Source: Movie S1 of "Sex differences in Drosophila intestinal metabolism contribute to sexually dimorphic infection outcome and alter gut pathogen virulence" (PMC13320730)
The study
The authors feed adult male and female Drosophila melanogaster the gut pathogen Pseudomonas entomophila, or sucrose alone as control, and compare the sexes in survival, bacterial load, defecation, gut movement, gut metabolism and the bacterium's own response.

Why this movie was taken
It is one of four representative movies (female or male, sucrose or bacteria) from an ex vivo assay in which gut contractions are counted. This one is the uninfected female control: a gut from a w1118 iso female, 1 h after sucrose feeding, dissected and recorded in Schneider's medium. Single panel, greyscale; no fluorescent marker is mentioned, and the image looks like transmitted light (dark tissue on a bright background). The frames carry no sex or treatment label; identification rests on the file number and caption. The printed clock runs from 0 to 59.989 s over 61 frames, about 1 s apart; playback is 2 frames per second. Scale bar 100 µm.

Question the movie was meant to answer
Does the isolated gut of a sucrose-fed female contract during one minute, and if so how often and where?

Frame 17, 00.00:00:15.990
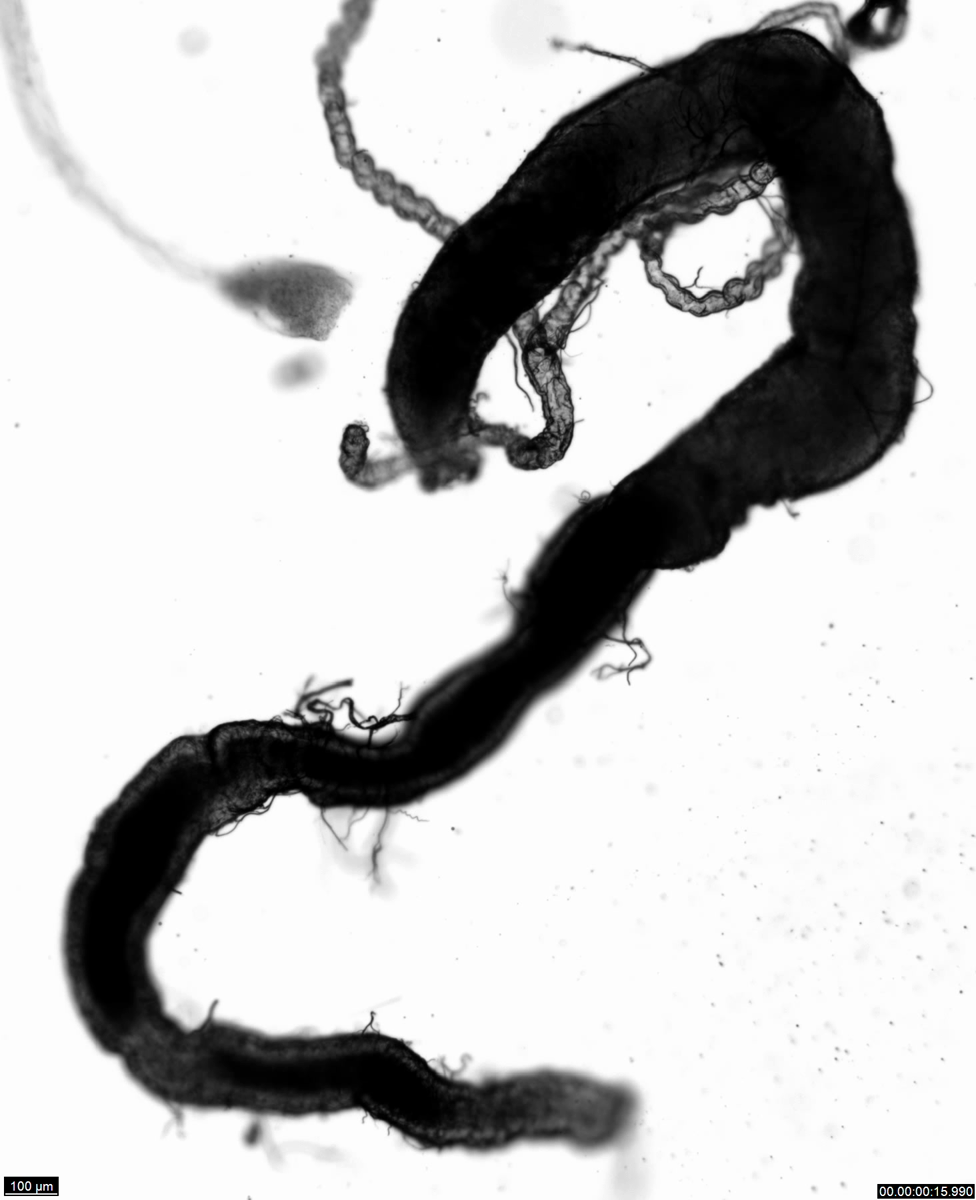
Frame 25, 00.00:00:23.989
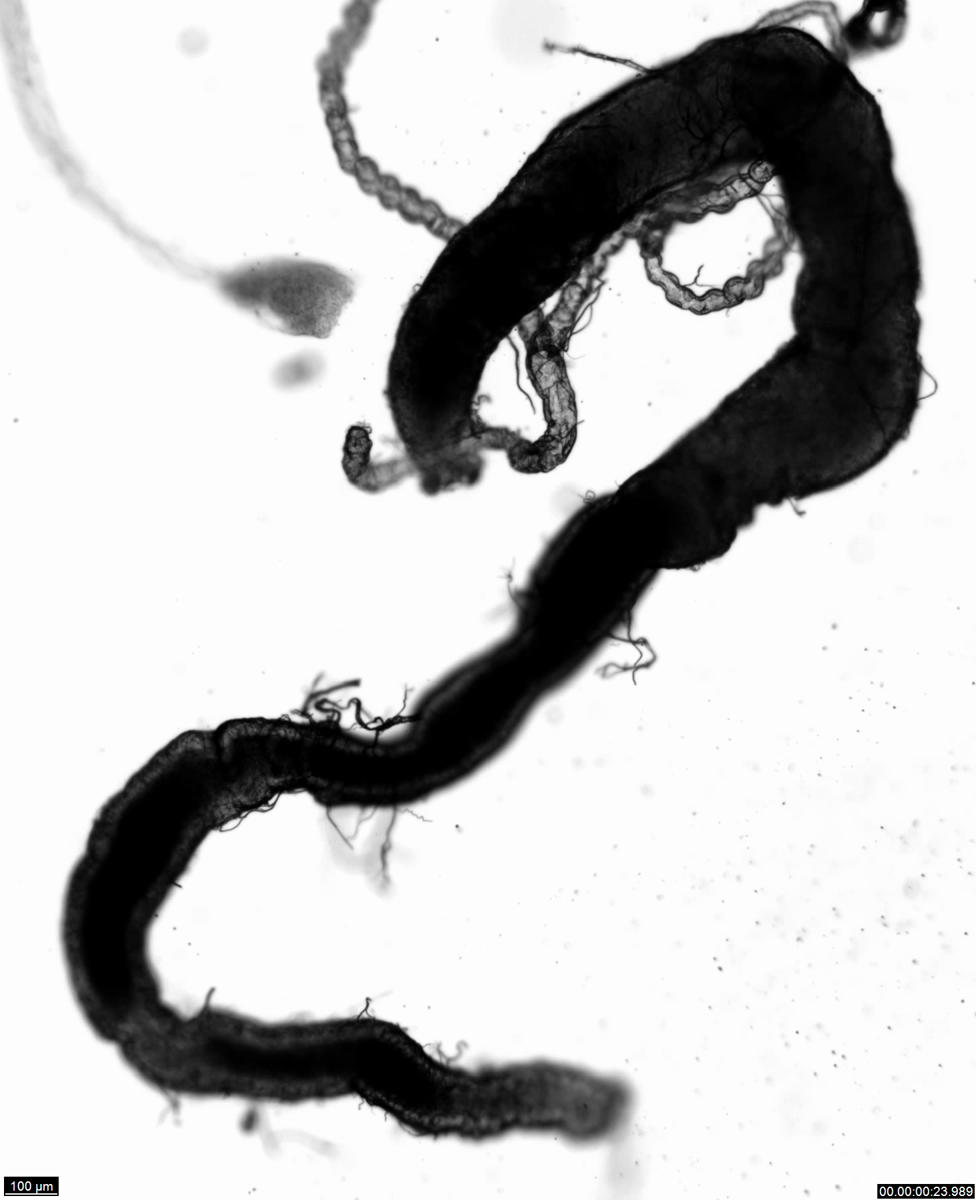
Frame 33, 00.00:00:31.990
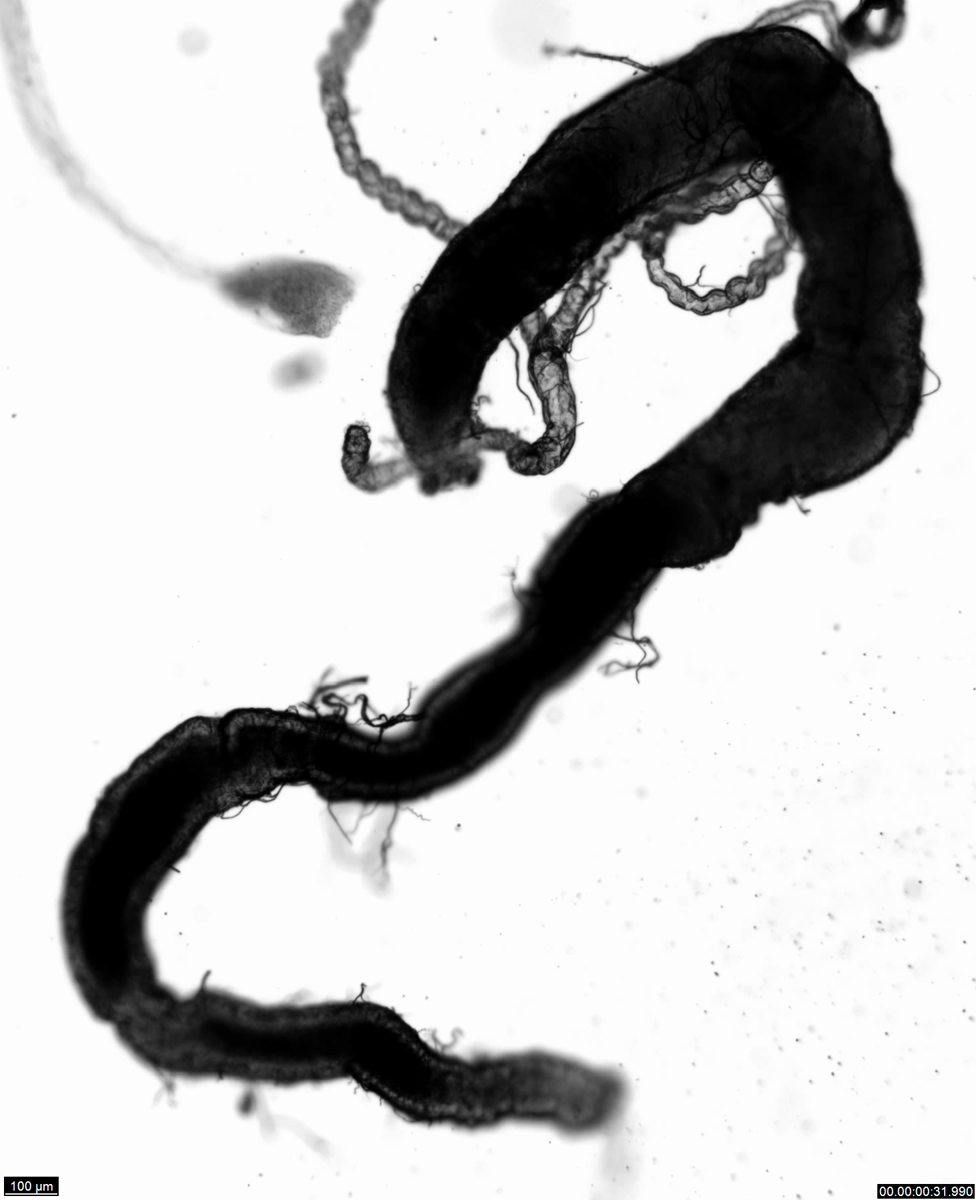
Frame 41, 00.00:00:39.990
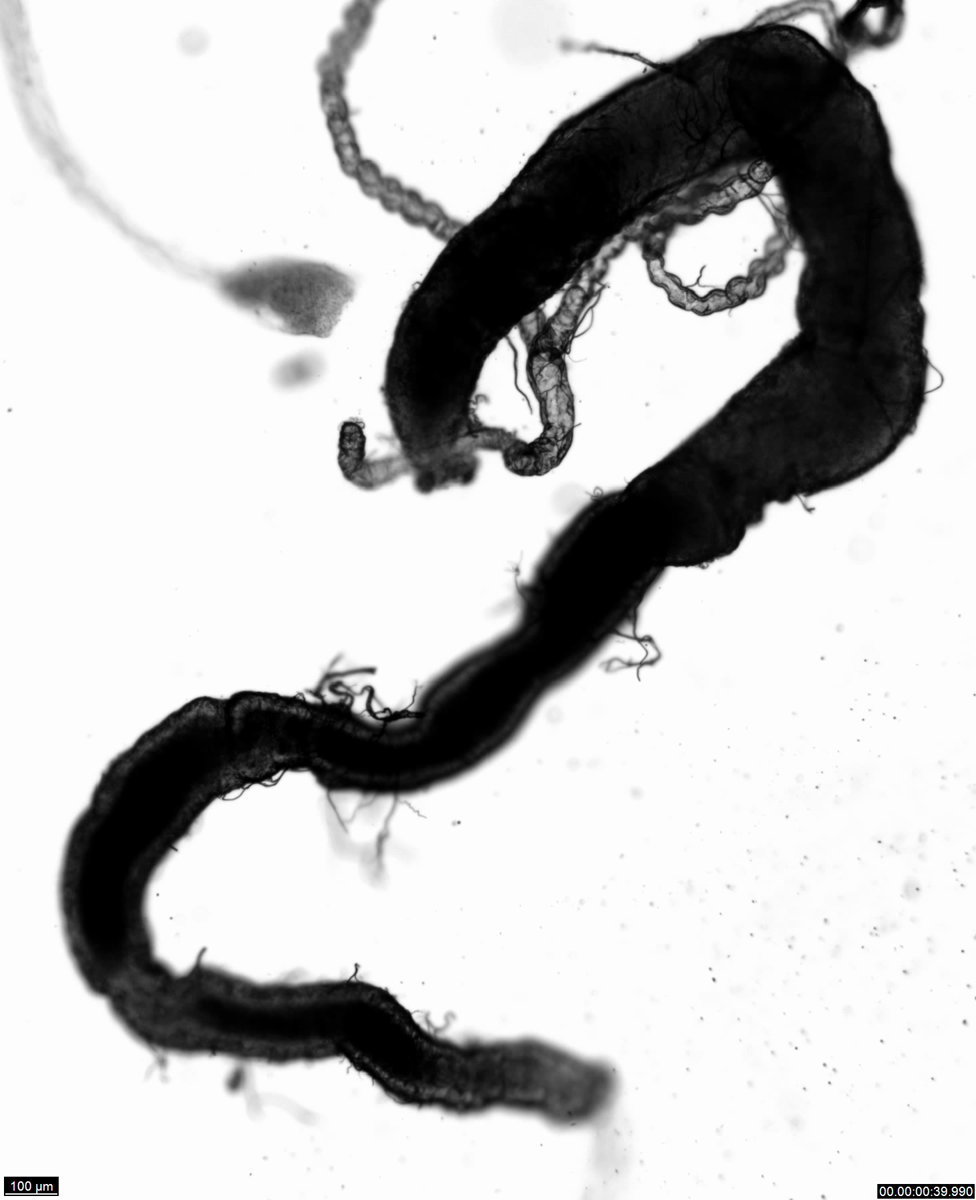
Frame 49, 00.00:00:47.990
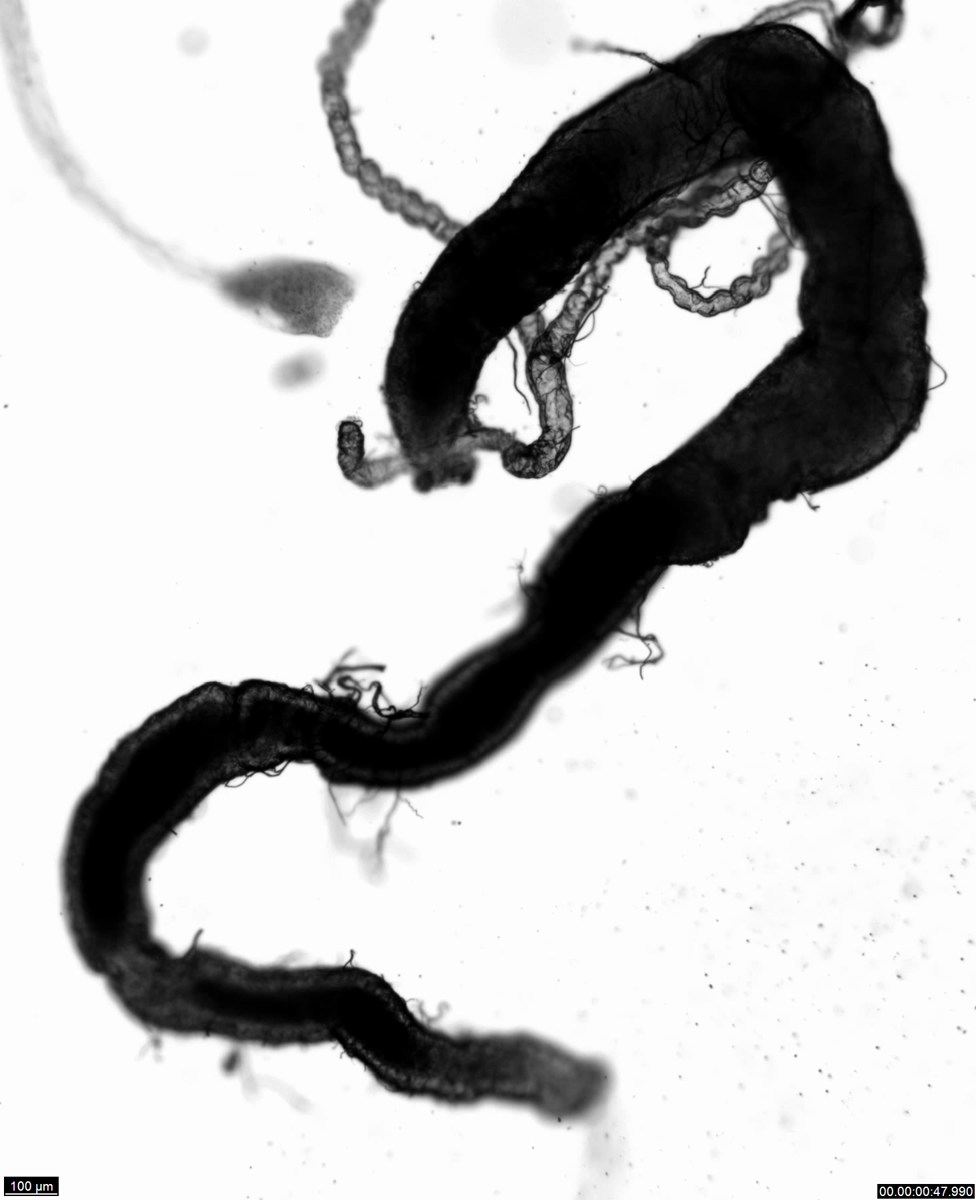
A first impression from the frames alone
The ureter slides to and fro while the isolated gut tube shows no contraction cycle. Seen (measured in earlier notes): the ureter moves along its own axis toward its attachment and back more than ten times, often about every 2 s (19-27 s, 49-57 s). It carries the joined tubules, while the adjacent gut wall moves far less. Established: fly ureters carry circular and longitudinal muscle [PMC7093152]. Inference: a local muscle pacemaker in the lowest ureter or its junction survives dissection and runs independently of midgut muscle. The background mentions only gut contractions, so an assay counting any visible movement could score this as gut motility. One frame per second may misstate the rhythm.

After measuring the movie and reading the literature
Fly urinary duct twitches beside a quiet gut
In one movie of one healthy female fly's gut, the duct that drains the kidney tubules jerks back and forth about 15 times in 52 seconds while the gut wall beside it stays almost still; what drives it was not tested.

First, the limits. This is one ureter in one gut; none of the other three movies shows a recognisable ureter with its tubules. The tests that would identify the driver, muscle calcium, severing the ureter, or the original 200 ms images, could not be run.

What is seen is clear. From frame 10 onward the ureter beside the free gut end jerks toward its attachment and back: 15 strokes at the fork in 52 s, 14 at mid ureter. The fork moves 2.7 px rms from frame to frame, up to 6-7 px; the gut wall next to it moves about 0.4 px and has no stroke train. Separate landmarks agree (r 0.94-0.99), so this is not noise or drift.

Two parts of the first reading weaken. The 2 s rhythm is barely above shuffled data (6%), and nothing shows a pacemaker. The gut is quiet only at its posterior part, where three clean width traces are flat while the same method shows transient peaks in Movie S3. The lower-left gut travels far in irregular steps, unrelated to the ureter.

Where the force arises is inference. The ureter beside its attachment barely moves, motion peaks near the fork and shrinks outward along both tubule arms, the bend-to-lower-ureter segment shortens on downstrokes (r -0.80), and the gut end recoils slightly. Contraction of lower-ureter muscle explains this best, about 70%. Several measurements do not help it. Summed ureter length shows no clear shortening train; the neighbouring segment correlates the other way (+0.41); the arm swings as one piece and the left tubule moves mostly sideways. Bend angle follows the fork whatever the cause. A small contraction hidden in the out-of-focus junction could swing the arm (about 15%).

The text searched does not mention the ureter. Figures 3D and 5I plot counts without location. The supplement counts any visible contraction in any region of the gut, by hand, unblinded, and excludes two motionless female sucrose guts. If ureter strokes were counted, they would be a sizeable share of the typical 24-25 per minute; nothing shows that they were.

Biologically this is ordinary. The nearest paper opened, PMC9122315, already describes ureter muscle controlling flow by peristalsis, and PMC7093152 shows the muscle. What is left is one measured ex vivo example and a modest caution to score gut wall and ureter separately.

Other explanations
1. Hidden pylorus or hindgut stump moves the ureter (about 15%). For: the junction is out of focus under the gut end; a small change in the exit angle could swing a stiff arm, as the near-rigid upper ureter and common swing direction allow. Against: base and ureter beside it are nearly still and slightly opposite in phase.
2. Pull from tubule ends or trachea (about 8%). For: tubules near the fork move as much as the ureter; tL1 moves sideways, as a tether might do; tubule ends are off-field. Against: motion shrinks outward on both arms; gut and trachea stay still.
3. Passive jitter or flow on a flexible arm (about 5%). For: the upper-left tissue, though moving only 0.06-0.10 px, is weakly correlated with the fork (r -0.52 x, 0.44 y). Against: lower-left gut does not correlate (r -0.36 to 0.02) and debris-scale motion is slow.
4. Stage or focus artefact (about 2%): motion is local.
Tracking noise is excluded: landmarks agree (r 0.94-0.99) and the kymograph shows the strokes.

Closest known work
PMC9122315 (opened), nearest: states that the adult Drosophila ureter is surrounded by visceral muscles that control fluid flow by peristalsis. Same: organ, species, muscle-driven movement. Differs: in the passages read it is a cited statement with fixed images, with no time trace. Left as new: a tracked ex vivo trace of one ureter, and the caution for 'any region' counts.
PMC7093152 (opened): circular and longitudinal ureter muscle; no movement in passages read.
PMC6138423 (opened): visceral muscle contractions after bacterial ingestion; no ureter in passages read.
PMC3319558 (opened): tubules cut at the lower ureter; no contraction found.
PMC11697180 (opened): tubule-gut flow and peristalsis in Bactrocera; no ureter movement in passages read.
Eight searches showed no title or opening about ureter movement in a gut-contraction count; reference 7 of PMC9122315 was not read.

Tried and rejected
A 2 s rhythm was tested and not established. Summed ureter length did not show a clear shortening train. Rigid-rotation fit gave a distant, meaningless pivot. Dense flow gave false patches in blank background. Widths failed at overlapping stations and throughout Movie S4; some Movie S3/S4 landmarks lost lock. Positive control for widths: Movie S3 stations vary 0.14-1.34 px rms with visible transient peaks. Bend angle was dropped as evidence for the driver because it is geometrically tied to the fork's descent.

